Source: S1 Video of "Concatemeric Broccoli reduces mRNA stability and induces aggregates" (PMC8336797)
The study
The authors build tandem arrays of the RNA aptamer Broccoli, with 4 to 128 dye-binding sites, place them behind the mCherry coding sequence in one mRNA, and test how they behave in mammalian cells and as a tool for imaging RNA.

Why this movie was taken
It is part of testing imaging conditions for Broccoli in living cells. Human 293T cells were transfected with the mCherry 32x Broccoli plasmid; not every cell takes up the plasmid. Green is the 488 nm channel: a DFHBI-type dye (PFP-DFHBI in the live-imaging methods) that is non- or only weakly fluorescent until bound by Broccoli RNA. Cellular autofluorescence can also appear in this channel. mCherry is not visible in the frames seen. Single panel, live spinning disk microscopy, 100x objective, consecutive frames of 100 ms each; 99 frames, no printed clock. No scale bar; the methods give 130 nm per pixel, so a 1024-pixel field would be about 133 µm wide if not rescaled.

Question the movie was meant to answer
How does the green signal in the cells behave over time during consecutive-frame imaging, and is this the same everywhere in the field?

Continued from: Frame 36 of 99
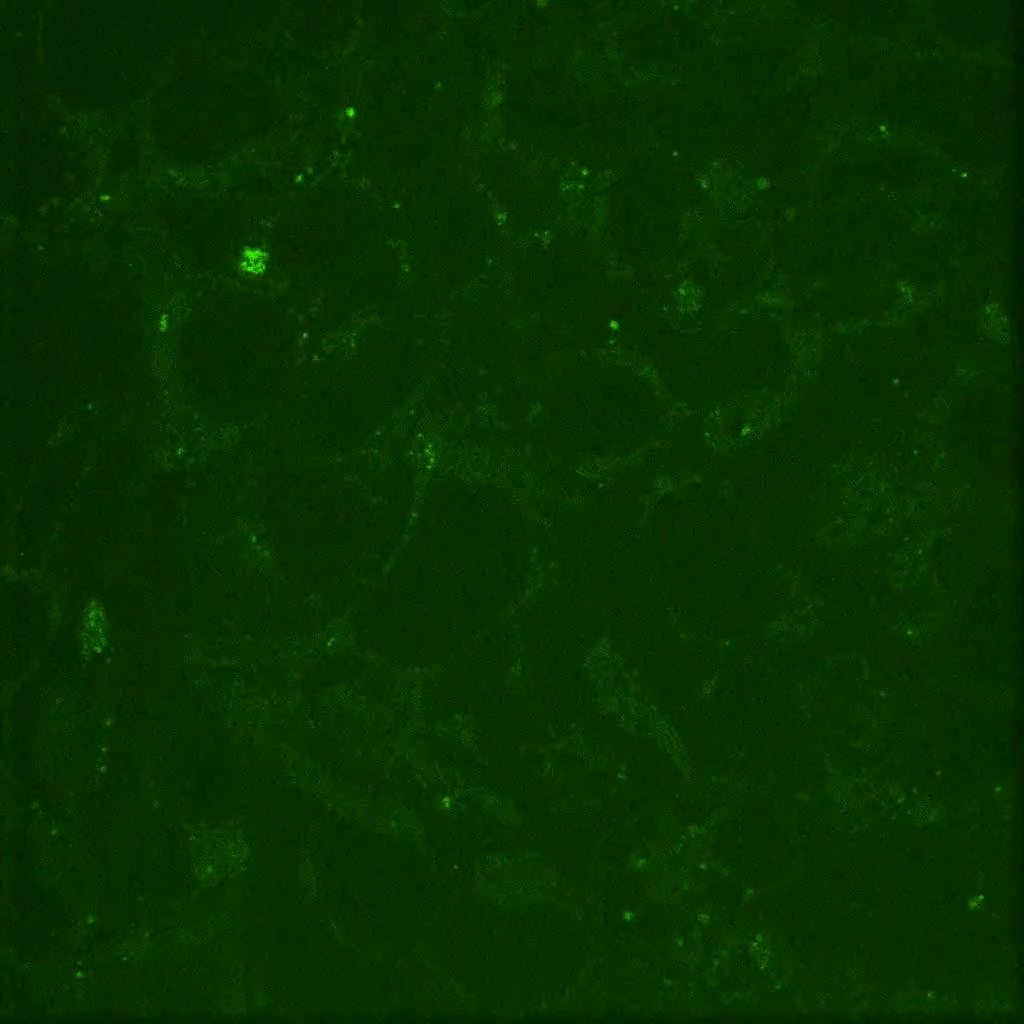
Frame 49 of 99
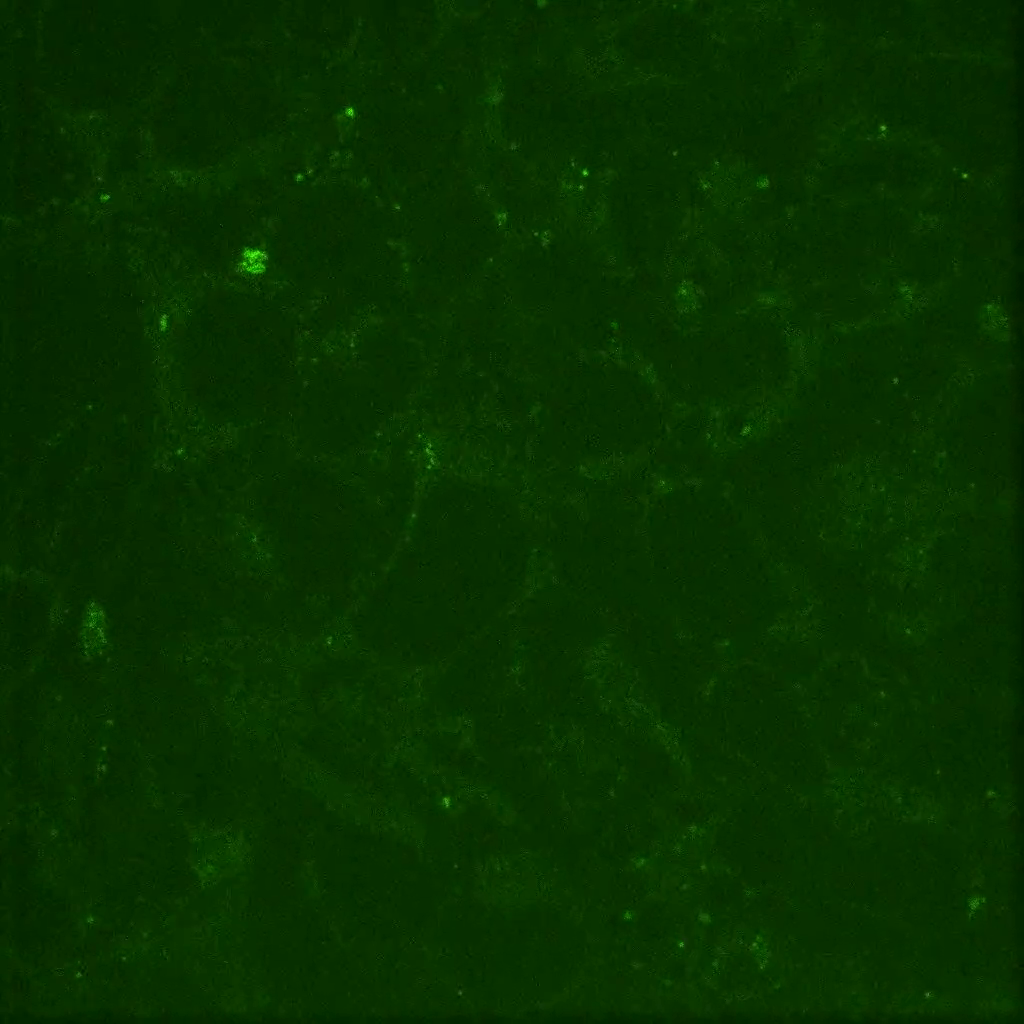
The cells' diffuse signal has settled at its floor: between 3.5 and 4.8 s, the faint haze around the dark nuclei barely changes. The transfected cells do not visibly regain signal, so any dye exchange on their aptamers still adds too little to see under unbroken light. What remains is probably mostly autofluorescence and unbound dye.

The visible changes are now in granules. The bright granule beside a dim cell's nucleus right of centre, which had brightened earlier, now shrinks steadily to about a third. Similar granules nearby stay sharp, which rules out a general focus shift. Having already gained light once, it is more likely a vesicle sliding out of the thin optical section than one that is bleaching. A granule near the right edge also creeps inward by about 1 µm in these 1.3 s, so vesicles are indeed moving.

The elongated cluster at the left dulls further and loses its brighter lower spot. The largest cluster stays grainy and in place but declines slowly too, to about 70% of its starting level, as a light-stable but bleachable emitter would.

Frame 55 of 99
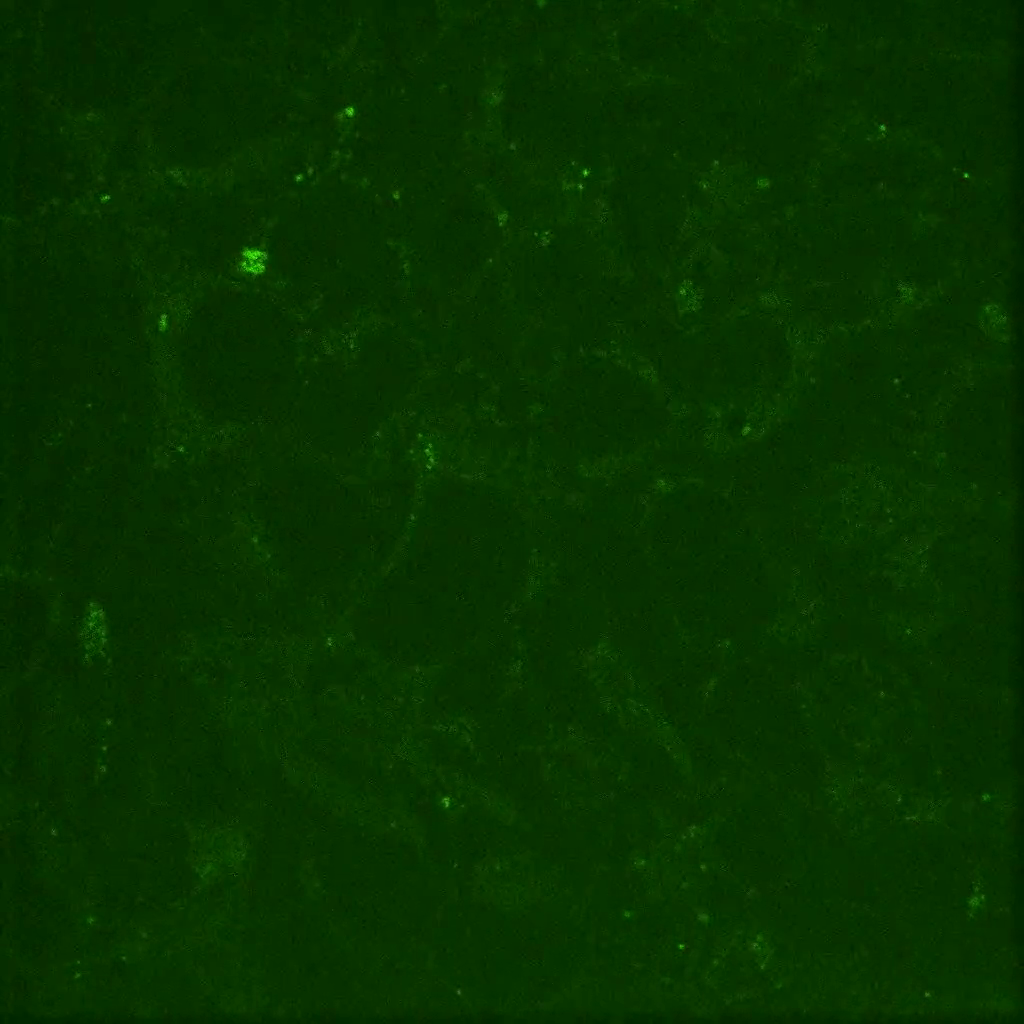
Vesicles are travelling in the cells while the diffuse signal stays at its floor. Between 4.8 and 5.4 s a granule to the right of the largest cluster, until now nearly still, sets off in a straight line and covers about 1.4 µm in half a second. A run this directed suggests motor transport along a microtubule, although it is faster than the average of about 1.2 µm/s measured for dynein–dynactin in HeLa cells (PMC13016606). The granule near the right edge creeps further inward, and the one beside the nucleus right of centre finishes disappearing by about 5.1 s, as if it left the optical section.

No transfected cell regains diffuse signal, so dye rebinding to the Broccoli arrays still adds nothing visible under continuous light. The largest cluster and the elongated one at the left keep their place, with only slight further loss.

The surviving granules now dominate the field, including in cells that never had bright cytoplasm. They are therefore poor evidence of Broccoli RNA and are more likely autofluorescent lysosomal material or trapped dye. In a late frame taken alone, they could be mistaken for RNA foci; the early, rapid loss is what marks the probable Broccoli signal.

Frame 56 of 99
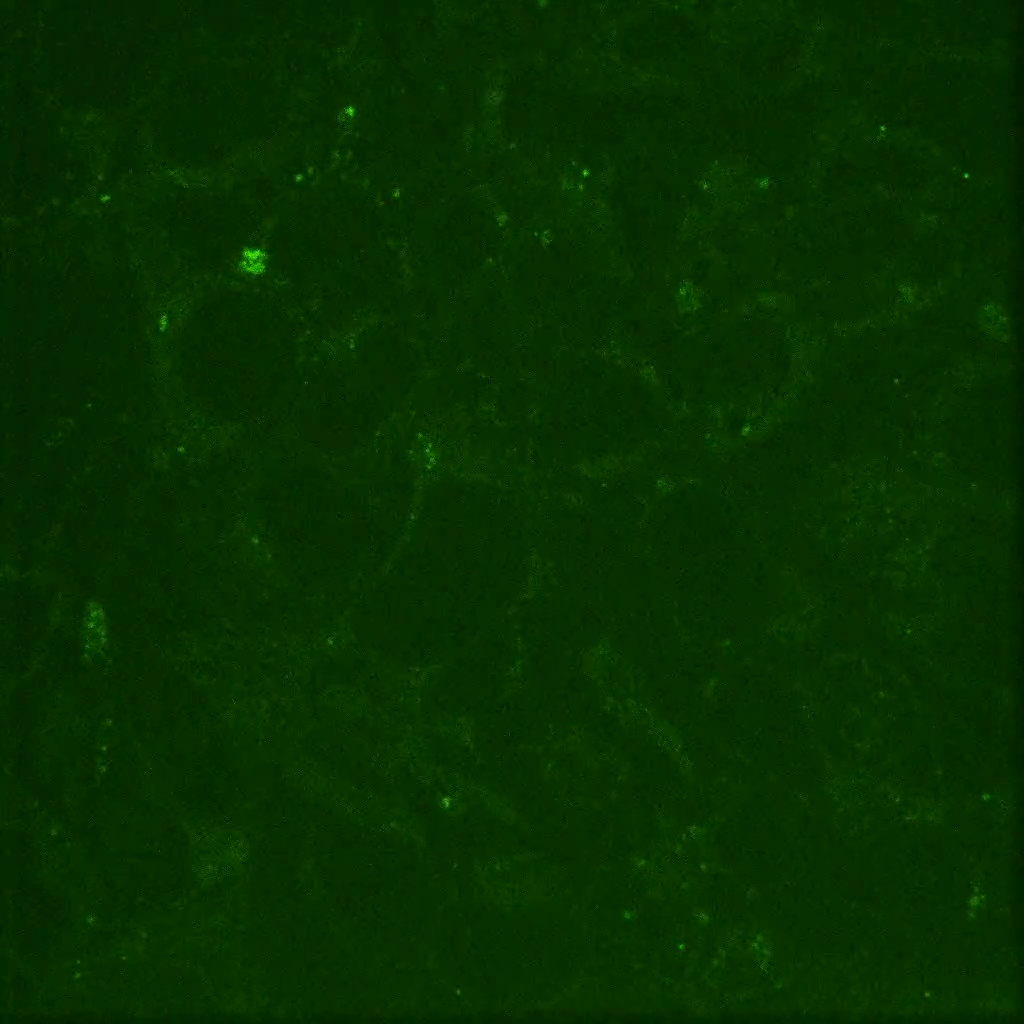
The cells' diffuse signal does not visibly change over this 0.1 s. The faint perinuclear haze stays at its floor, no transfected cell regains signal, and the largest cluster and the elongated one at the left keep their place and brightness. Small differences in haze texture around the nuclei at the upper right are no larger than frame-to-frame flicker.

The stillness of the haze fits a system whose light-sensitive pool is already spent: in the first second, one such interval was enough to dim the bright cells, whereas now it takes nothing measurable. Any Broccoli arrays still exchanging dye probably do so below the level of autofluorescence and unbound dye. The granule to the right of the largest cluster continues its run, advancing roughly 0.3 µm in this single interval, while most other granules stay put. Its movement marks it as a transported vesicle, although motion alone does not say what it contains.

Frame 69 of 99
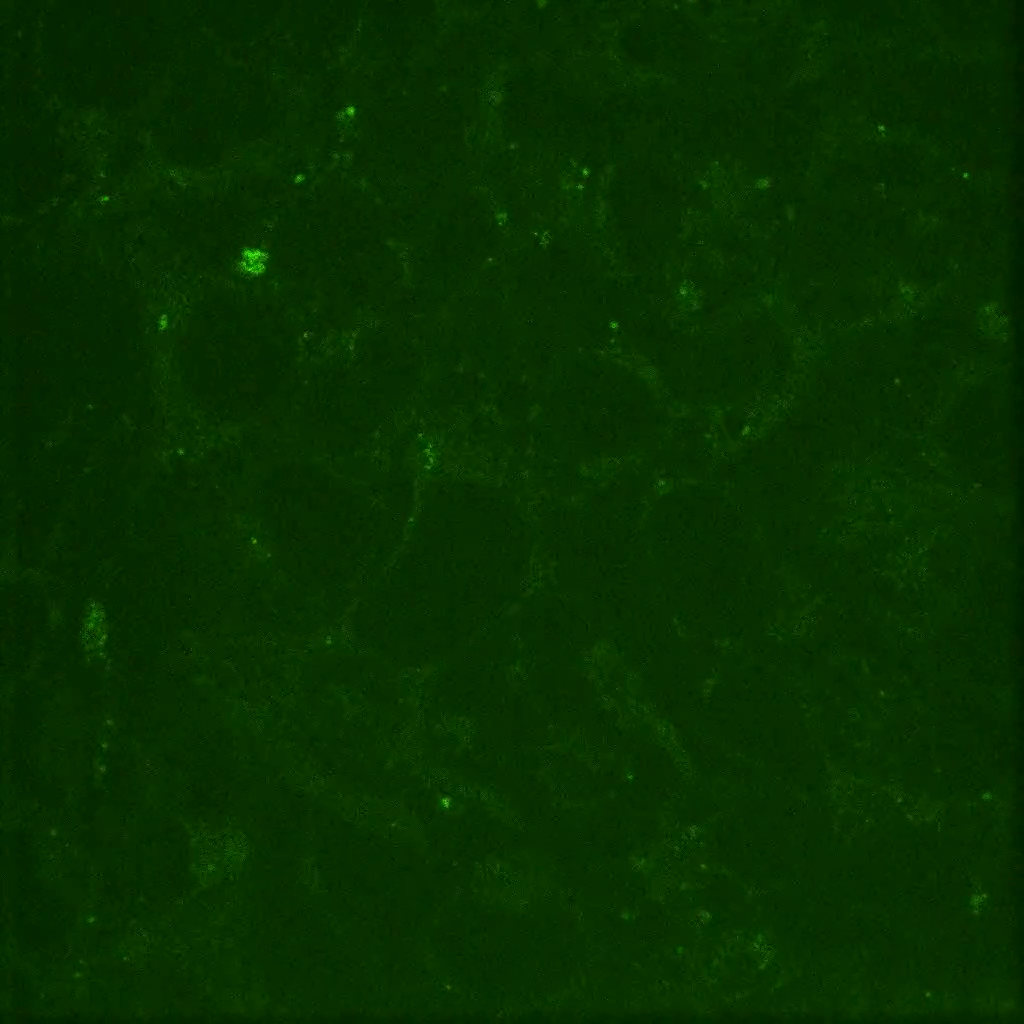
Small vesicles keep moving through and across the thin optical section while the cells' diffuse signal stays at its floor. The granule at the upper edge of the dark nucleus just right of centre, which vanished about a second earlier, returns to the same spot at about 6.3 s and then persists. A bleached body could not come back, so it had probably slipped out of the section in depth. Renewed dye binding to a local RNA cluster is less likely, since no cytoplasm relights.

The granule to the right of the largest cluster travels about another micrometre, then fades from about 6.0 s and is gone by 6.3 s, most simply because its run carried it out of focus. Near the bottom of the field another small granule creeps about 1.4 µm sideways over the interval. Opposite changes in nearby granules argue against a general focus shift. The largest cluster and the elongated one at the left hold their place and brightness, as light-stable lysosomal material would.

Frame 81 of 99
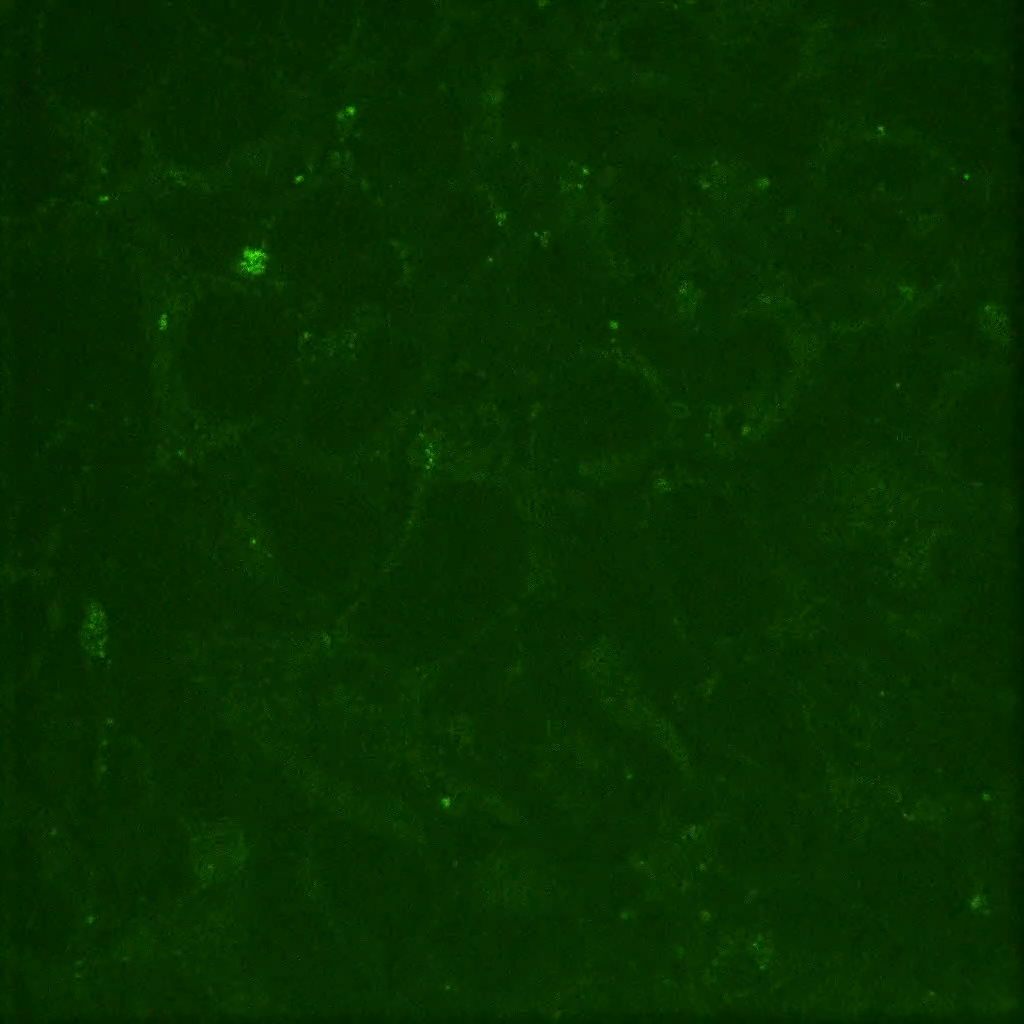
The cells show little change between 6.8 and 8.0 s. The haze around the dark nuclei stays at its floor, and the formerly bright cells do not relight, so dye rebinding to any surviving Broccoli arrays still adds nothing visible under unbroken light. The fast loss took about a second, and the slower loss in granules is now very slow: the largest cluster drops by only a few per cent of its starting brightness. What remains is probably a light-stable emitter such as lysosomal autofluorescence, with perhaps a little unbound dye.

The granule that came back at the upper edge of the nucleus just right of centre stays visible throughout, so its return was not a one-frame flicker; a vesicle that re-entered the optical section and settled remains the simplest reading. The small granule creeping near the bottom of the field slows and stops. The largest cluster and the elongated one at the left keep their place and texture.

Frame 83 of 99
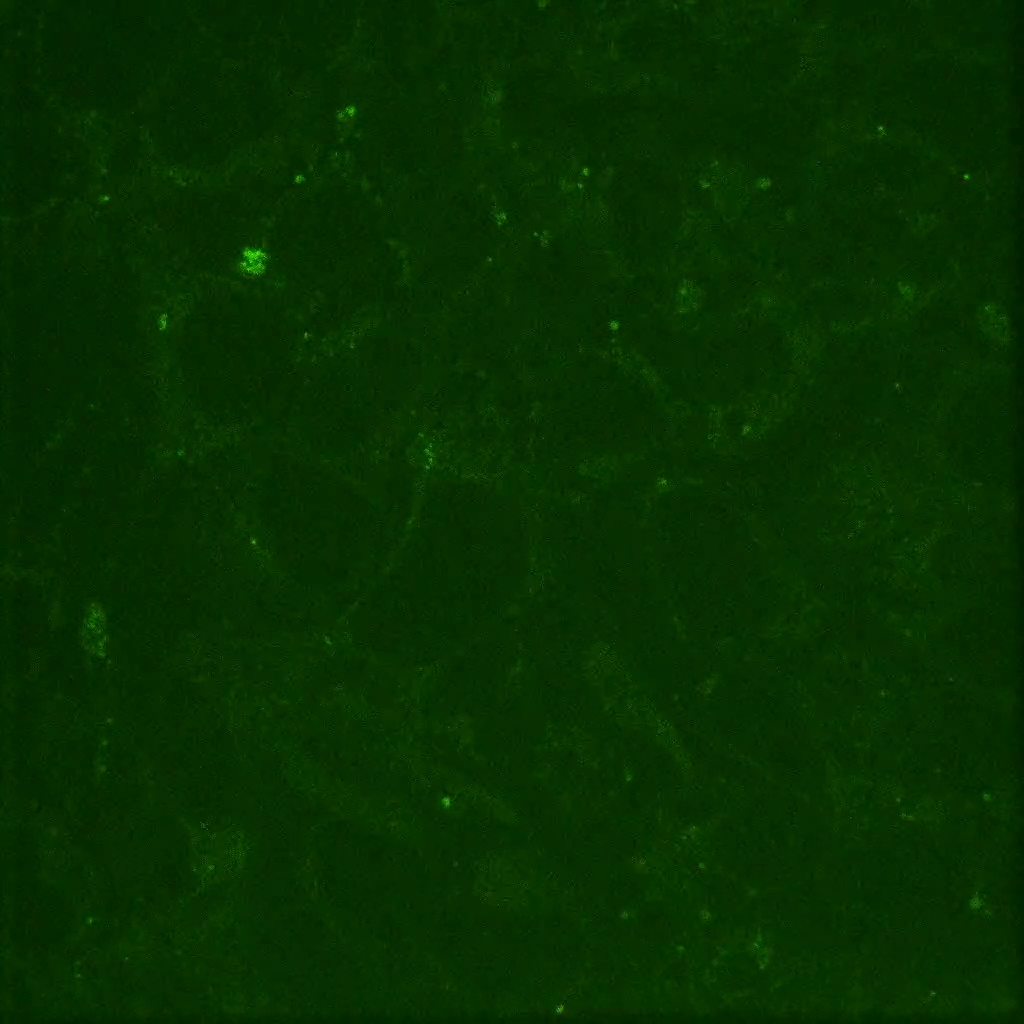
A vesicle is probably entering the thin optical section at the very bottom of the field: a small granule, barely detectable at 8.0 s, becomes distinct within these 0.2 s. It brightens over consecutive frames in one place, faster than any change in the surrounding haze. It needs to persist before counting as movement rather than flicker.

The rest of the field shows no sustained change. The haze around the dark nuclei stays at its floor, and the formerly bright cells do not relight, so any fresh dye binding to surviving Broccoli arrays remains too weak to see under continuous light. A band of perinuclear cytoplasm right of centre looks slightly fainter, but this is no larger than the flicker between neighbouring frames and cannot be read as further bleaching. The largest cluster, the elongated one at the left and the granules at the upper edge of the nucleus just right of centre all keep their places and brightness.

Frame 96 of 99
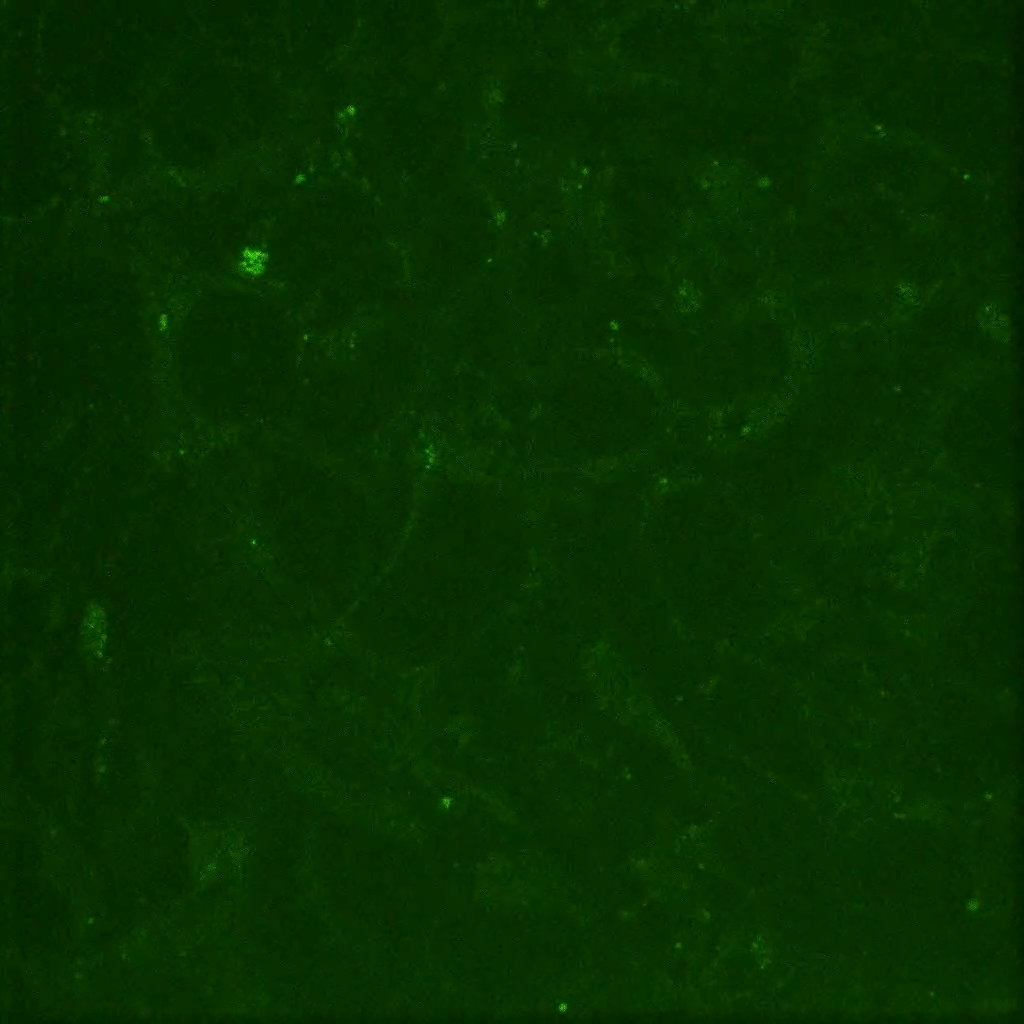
The cells' diffuse signal shows no sustained change between 8.2 and 9.5 s: the haze around the dark nuclei stays at its floor and no formerly bright cell relights. With under half a second left, the movie has shown no recovery of Broccoli-like fluorescence under unbroken light. It still cannot separate slow dye exchange from permanent bleaching, because the cells never get a dark pause.

The small granule at the very bottom of the field stays bright throughout, so its brightening was more than flicker. A vesicle moving into the thin optical section is the simplest explanation, since the cytoplasm nearby does not brighten with it. The largest cluster and the elongated one at the left keep their place and brightness, which continues to suit light-stable lysosomal material, though without a lysosome marker or untransfected control that identity remains a guess.

